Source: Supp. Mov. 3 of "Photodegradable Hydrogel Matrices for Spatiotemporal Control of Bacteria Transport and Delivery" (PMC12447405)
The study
The authors form a photodegradable poly(ethylene glycol) hydrogel inside a microfluidic channel, set up a nutrient gradient across it (rich broth in a source well, buffer in a sink well), break down chosen areas with patterned 365 nm light, and film bacteria added to the sink well.

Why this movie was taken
To look at bacteria at a border between fully degraded (liquid) and fully intact hydrogel where three narrow lines, each drawn 9 µm wide and 208 µm long, had been exposed to different light doses. The numbers 21, 42 and 63 beside the lines match the doses in mJ/mm2; a higher dose means more degradation. Cells are Bacillus subtilis expressing GFP (green), in time-lapse widefield fluorescence, 20x objective. The hydrogel itself is not stained. Scale bar 100 µm; a clock in seconds is printed. The side facing the nutrient source is not labelled; from the paper's other figures it is probably the left, but this is unsure.

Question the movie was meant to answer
Where are the bacteria relative to the three lines, how do they move, and does this differ with light dose?

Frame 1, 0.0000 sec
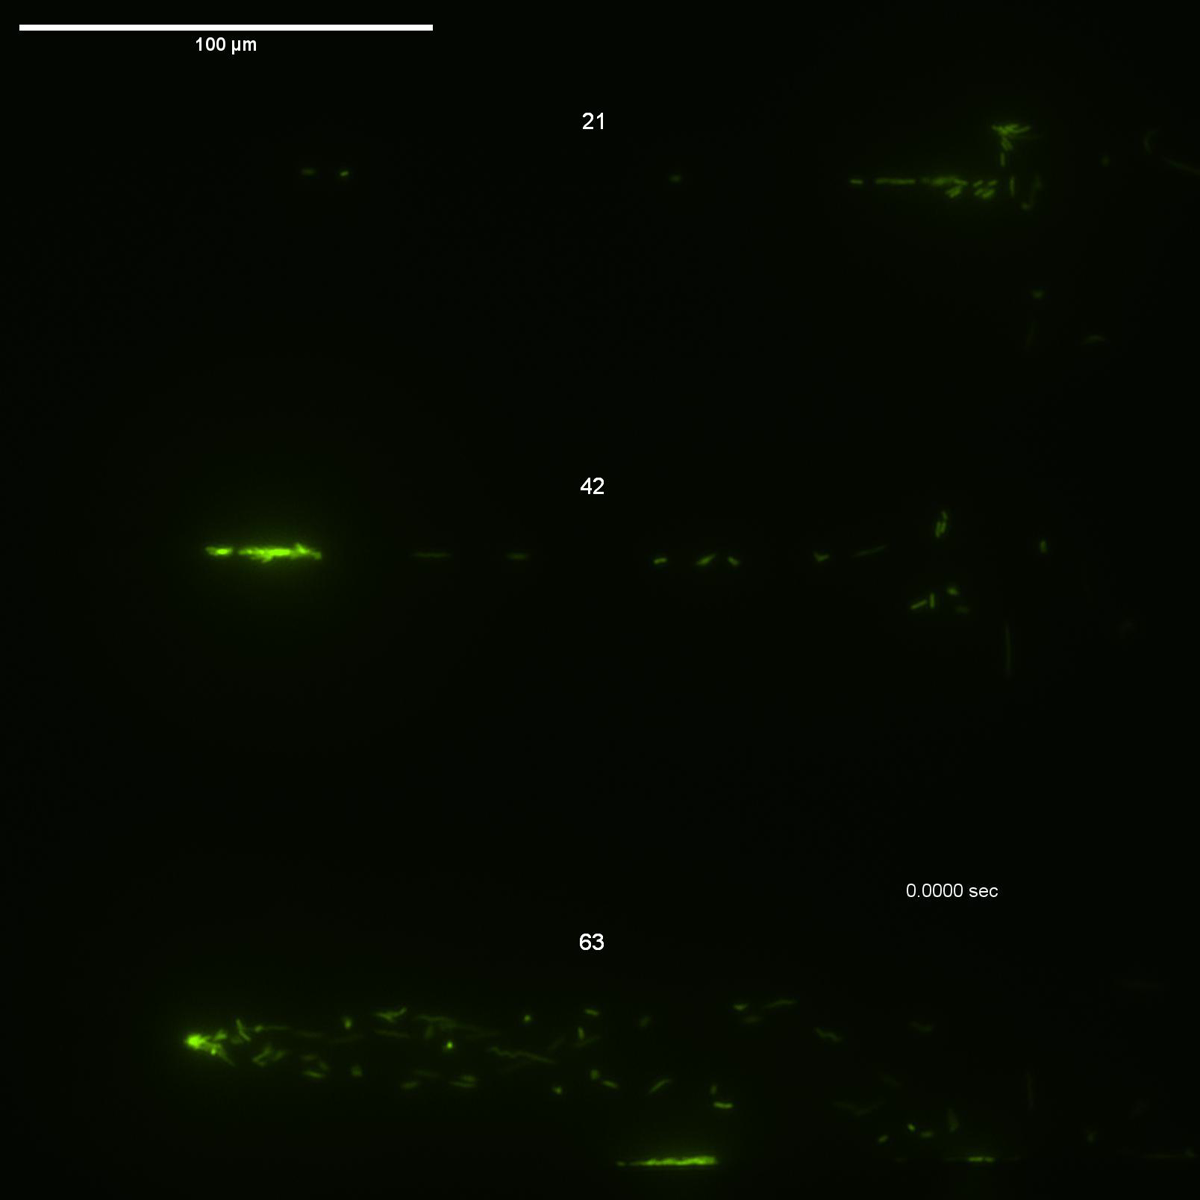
Bacillus subtilis is a rod-shaped bacterium that swims with rotating flagella and steers by chemotaxis, lengthening its runs when attractant rises. Here it meets a crosslinked PEG network whose nanometre-scale mesh normally passes nutrients but blocks cells. Light cuts the crosslinks, so each dose sets how much network is left to resist a swimming or growing cell. The experiment asks how much cutting lets cells in, and how they move once inside.

Cells have already entered all three lines, which seem to open at the right, where a few rods lie along the presumed gel border. At 21, most cells stay within about 40 µm of the mouth, largely in single file, with only a few faint cells deeper. At 42, sparse cells lie along one narrow track, and a dense group packs near the far end, about 190 µm in. At 63, many cells point in varied directions across a zone about 20 µm wide, wider than the 9 µm drawn, probably because scattered light softened the flanks; a bright cluster fills its tip. Crowding at the inner ends could reflect attraction to nutrient, growth in place or simple trapping. Faint elongated streaks at 63 hint at swimming during the exposure, but one frame cannot show it. A separate packed file below 63 lies outside that line's main track, its origin unclear.

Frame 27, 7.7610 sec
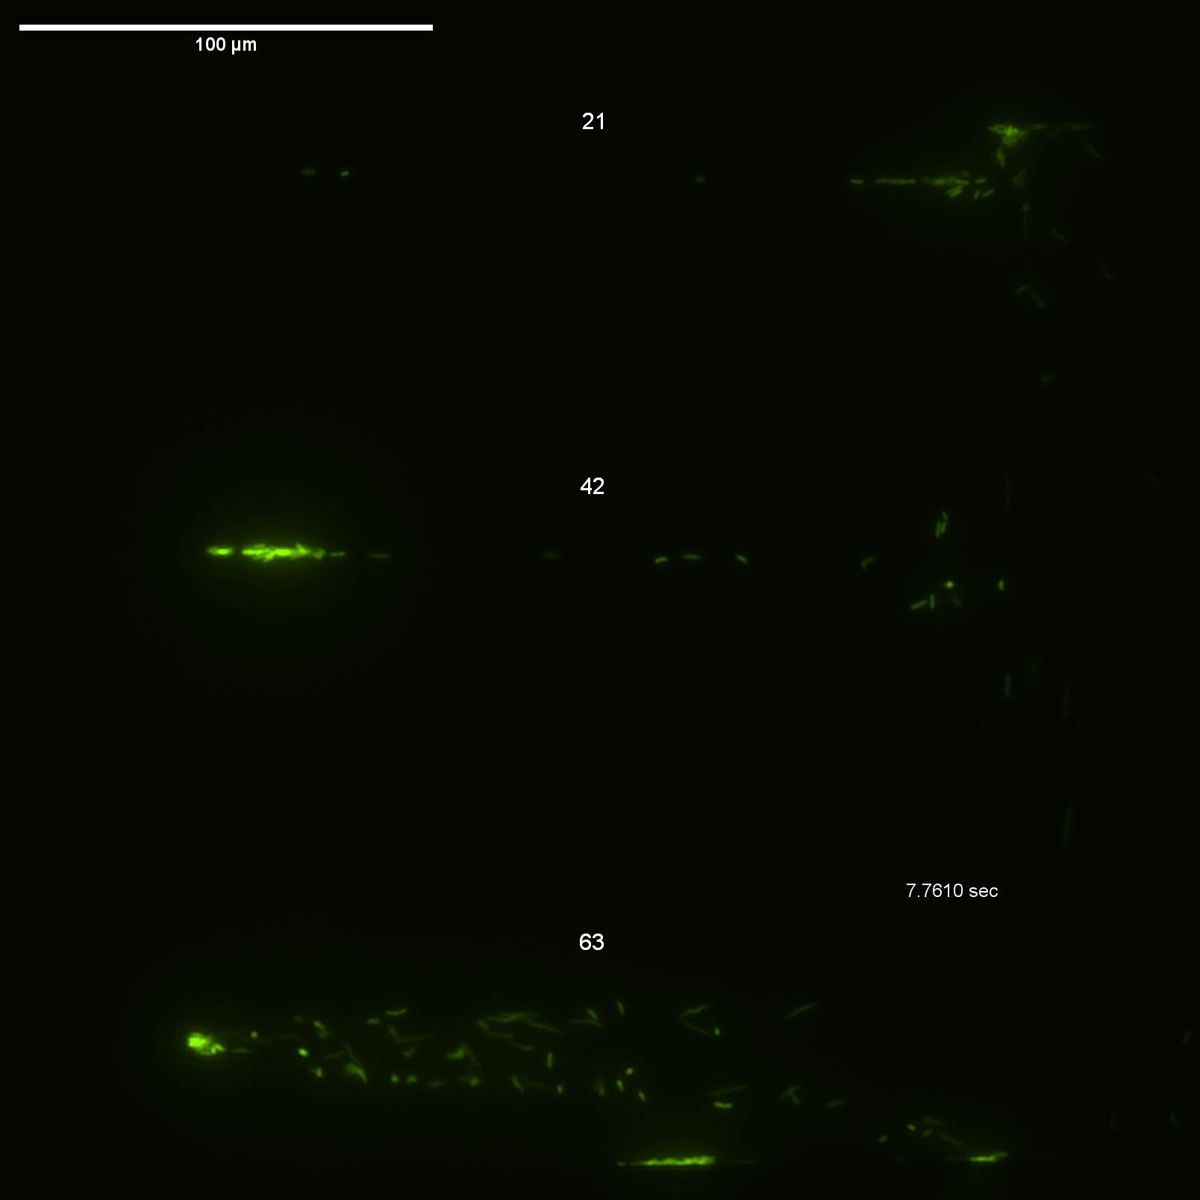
At 63, the bacteria are actively swimming through a network too weak to hold most of them: most rods outside the tip cluster have changed place and heading within 8 s, back and forth and across the zone, yet they stay within its flanks. This supports the earlier hint of swimming. A few flank rods keep their places, so the zone's edge probably still grips cells.

At 42, cells move mainly along the line's axis, probably because a narrow path prevents turning. Two swimmers join the packed inner group by about 5.5 s, one leaves it, and a slower cell comes up behind, while the core barely shifts; so at least some crowding comes from arrival, and 8 s is too short to judge growth. One mid-track rod stays put while others pass it.

At 21, the inner part of the file and the two deepest cells hold still, consistent with a network that still grips them. One faint cell waits, then moves about 6 µm toward the mouth, so confinement is not absolute. Outside, rods come and go along the border, many parallel to it, probably swimming along the gel wall. The body of the packed file below 63 stays jammed, but a cell darts some 35 µm out from its outer end along the same line and returns within 5 s, so that line too is open to swimming.

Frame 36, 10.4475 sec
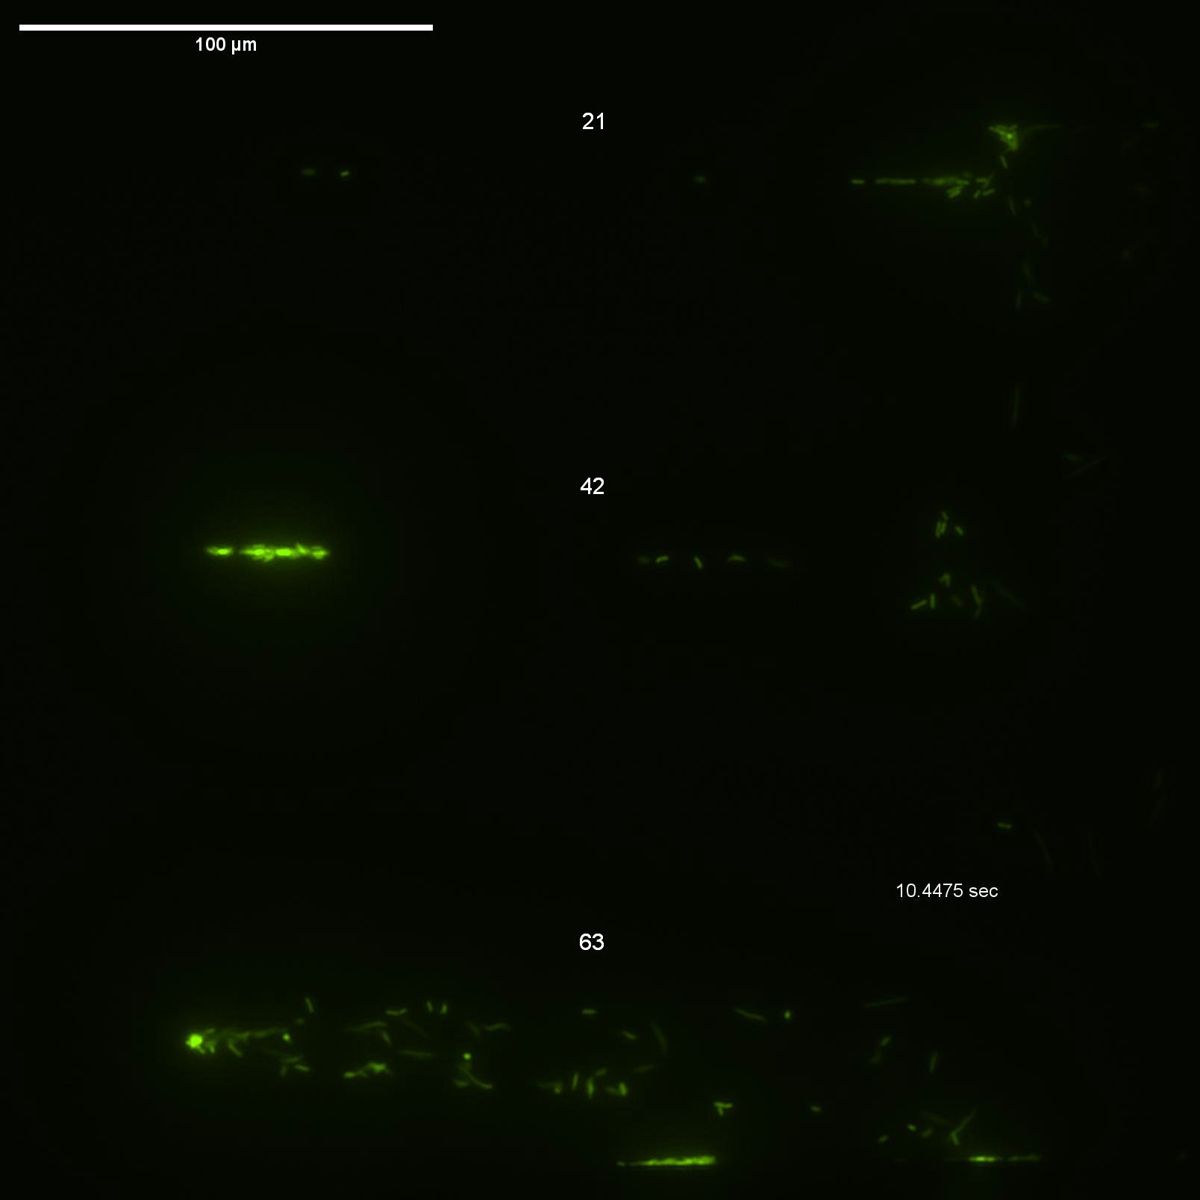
At 42, the softened track works as a two-way lane, and the inner group is still gaining cells. The rods trailing that group close up to it within about a second and stay, which strengthens arrival as one source of crowding. Farther out, one cell moves inward more than 20 µm over 2.7 s while another moves a similar distance toward the mouth, so not every cell is committed to the presumed nutrient side. A mid-track rod now lies steeply across the path, so my earlier suggestion that the track prevents turning was too strong; it probably restricts it.

At 63, the softened edge captures a swimmer. At about 8.4 s a rod noses into the upper flank near the inner end, stops pointing into the gel and keeps that place, while another upper-flank rod farther out has been fixed since the start. More rods now trail just behind the tip cluster, consistent with swimmers meeting firmer gel, though chemotaxis could add to this. Several rods stand across the lower flank, perhaps also nosing against intact network.

At 21, the inner file and isolated deep cells remain held while border cells keep exchanging.

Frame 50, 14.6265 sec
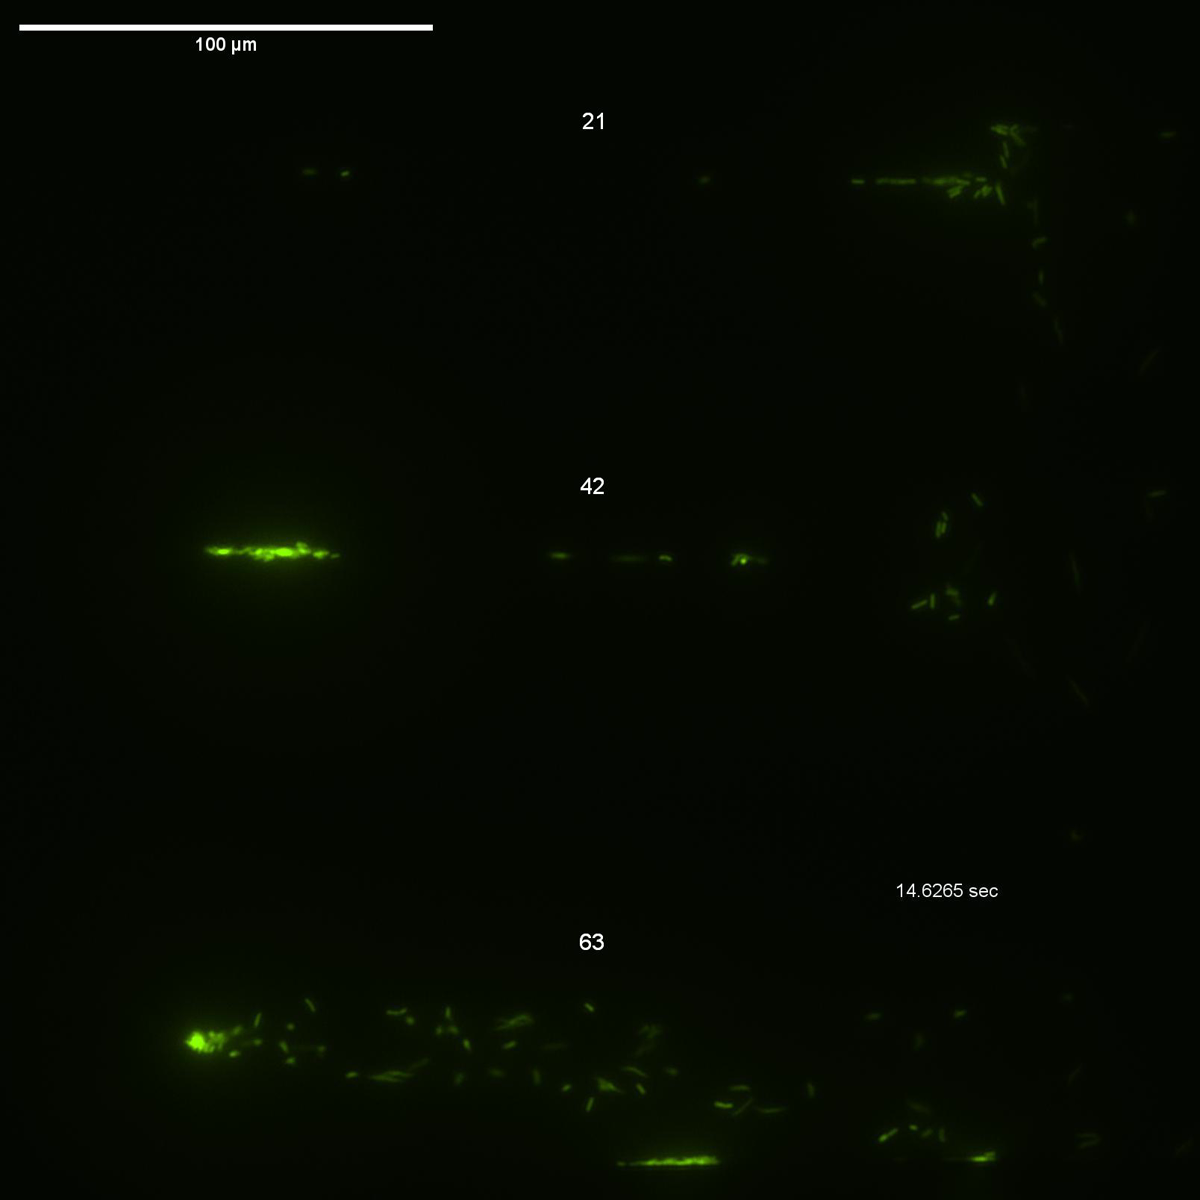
At 42, the inner group loses a cell to fast outward swimming, so it isn't a strict dead end. A faint rod pulls out of the group's outer end at about 11 s and heads toward the mouth, covering nearly 30 µm in 1.2 s before slowing sharply. That speed (about 24 µm/s) is in the range of free swimming: B. subtilis in liquid averages about 19 µm/s [PMC7298715]. This tempers my picture of arrivals that stay. Meanwhile another rod eases outward at the group's edge, two cells swim inward past the held mid-track rod, and one comes in from the mouth to a mid-track cell, so traffic remains two-way.

At 63, the tip cluster thickens as trailing rods close up behind it. Seconds are far too short for division, so this gain is accumulation. Other swimmers keep reshuffling, while two upper-flank rods remain fixed, consistent with a gripping edge.

At 21, the inner file and deep cells barely move; the clump at the border corner loosens into separate rods.

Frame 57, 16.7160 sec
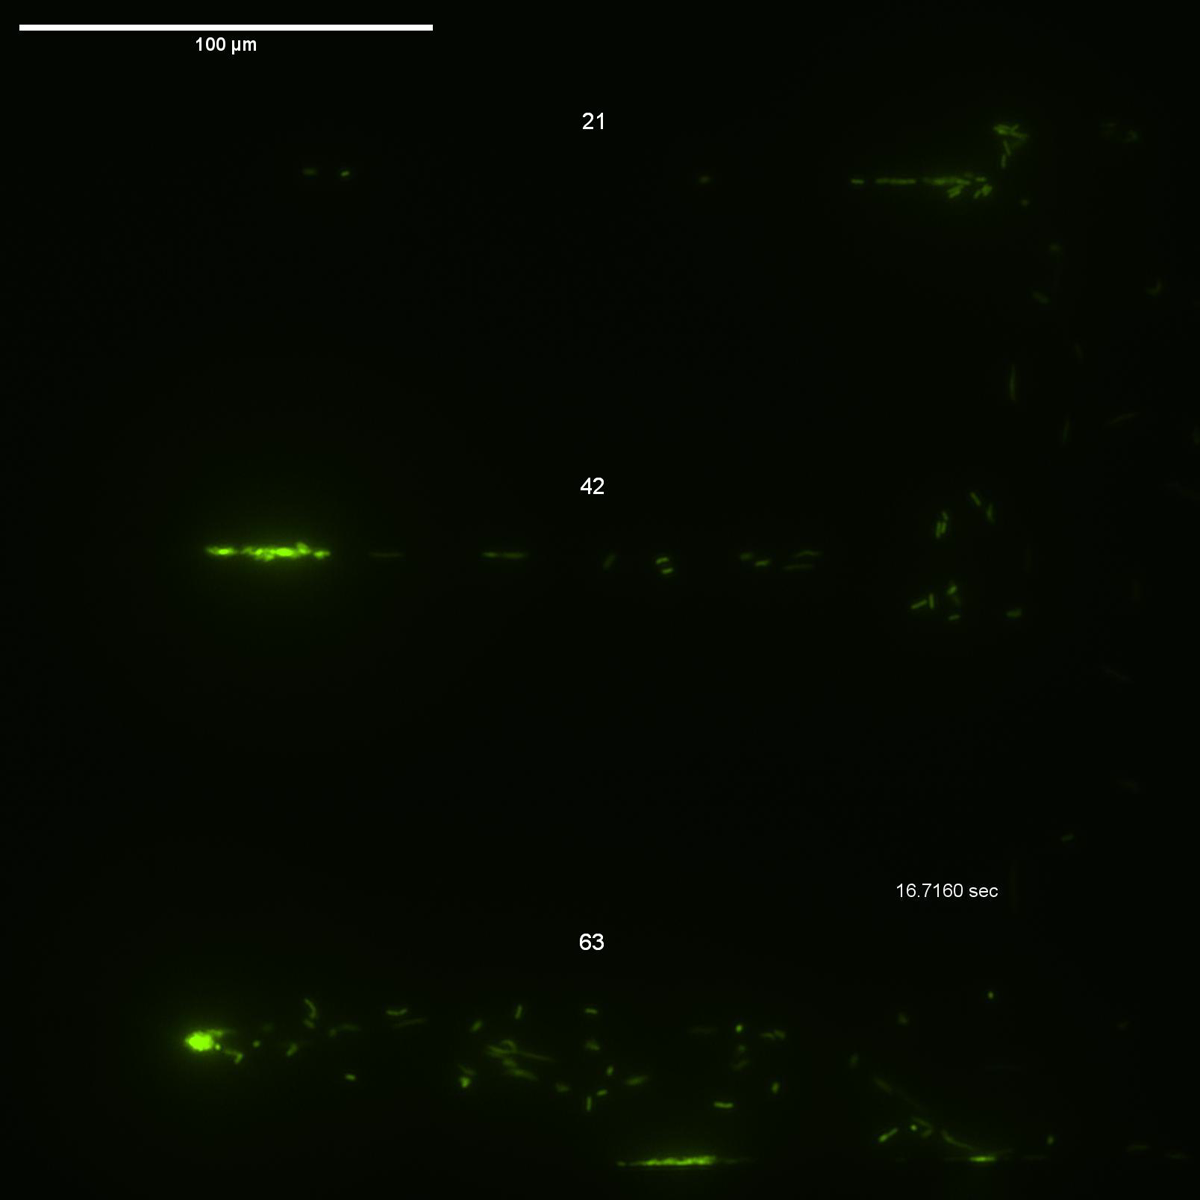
At 42, the inner group now loses another cell as well as gaining them. A faint rod pulls out from its outer end and swims toward the mouth, covering roughly 10 µm in 0.6 s, and the group's edge draws back slightly. Like the swimmer that left at about 11 s, it shows a core that stays packed while its margin exchanges cells. Two other cells move inward more slowly from mid-track, so traffic stays two-way. Two rods lie side by side farther out, so the softened track there is wider than one cell and may allow passing.

At 63, the tip cluster becomes rounder and brighter as some trailing rods close in, while swimmers behind it disperse. One upper-flank rod pivots almost in place, probably because the network holds part of it while its flagella still push.

At 21, the inner file and deep cells stay held; only mouth and border cells rearrange.

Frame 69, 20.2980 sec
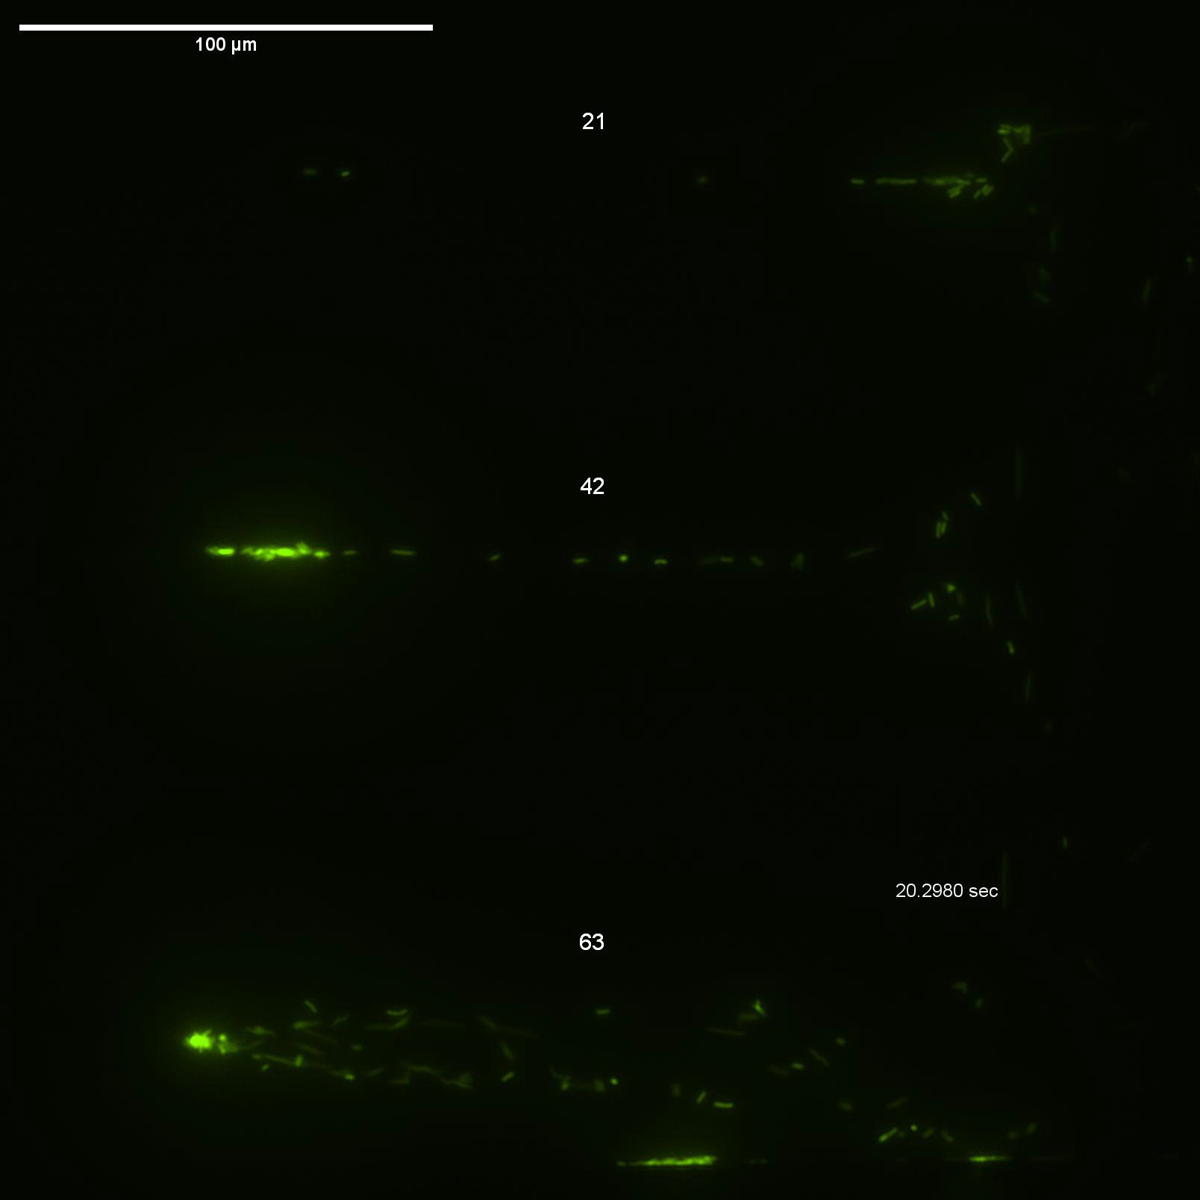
At 63, a batch of swimmers reaches the inner end without being committed to stay there. Rods gathered mid-zone at the start spread inward, and by about 19 s many fast, streaked cells crowd the region behind the tip. The tip cluster loosens at its outer edge to a smaller bright core with separate rods behind it, so its margin turns over like that at 42. Many swimmers now run along the two flanks, leaving the middle sparser, probably because firmer gel walls guide them. Two upper-flank rods remain held throughout.

At 42, cells probably pass each other inside the line. The faint rod that left the inner group swims outward and meets two incoming cells about 30 µm from the group; it overlaps first one, lying beside it at about 18 s, then the other, and each time two cells separate again. The outward rod ends about 40 µm out, while the leading incomer comes to within about 4 µm of the group. Side-by-side overlap makes passing the simpler reading, though a swap of directions cannot be excluded. The track is therefore probably soft or wide enough for two cells here too.

At 21, the deep cells and inner file stay held.

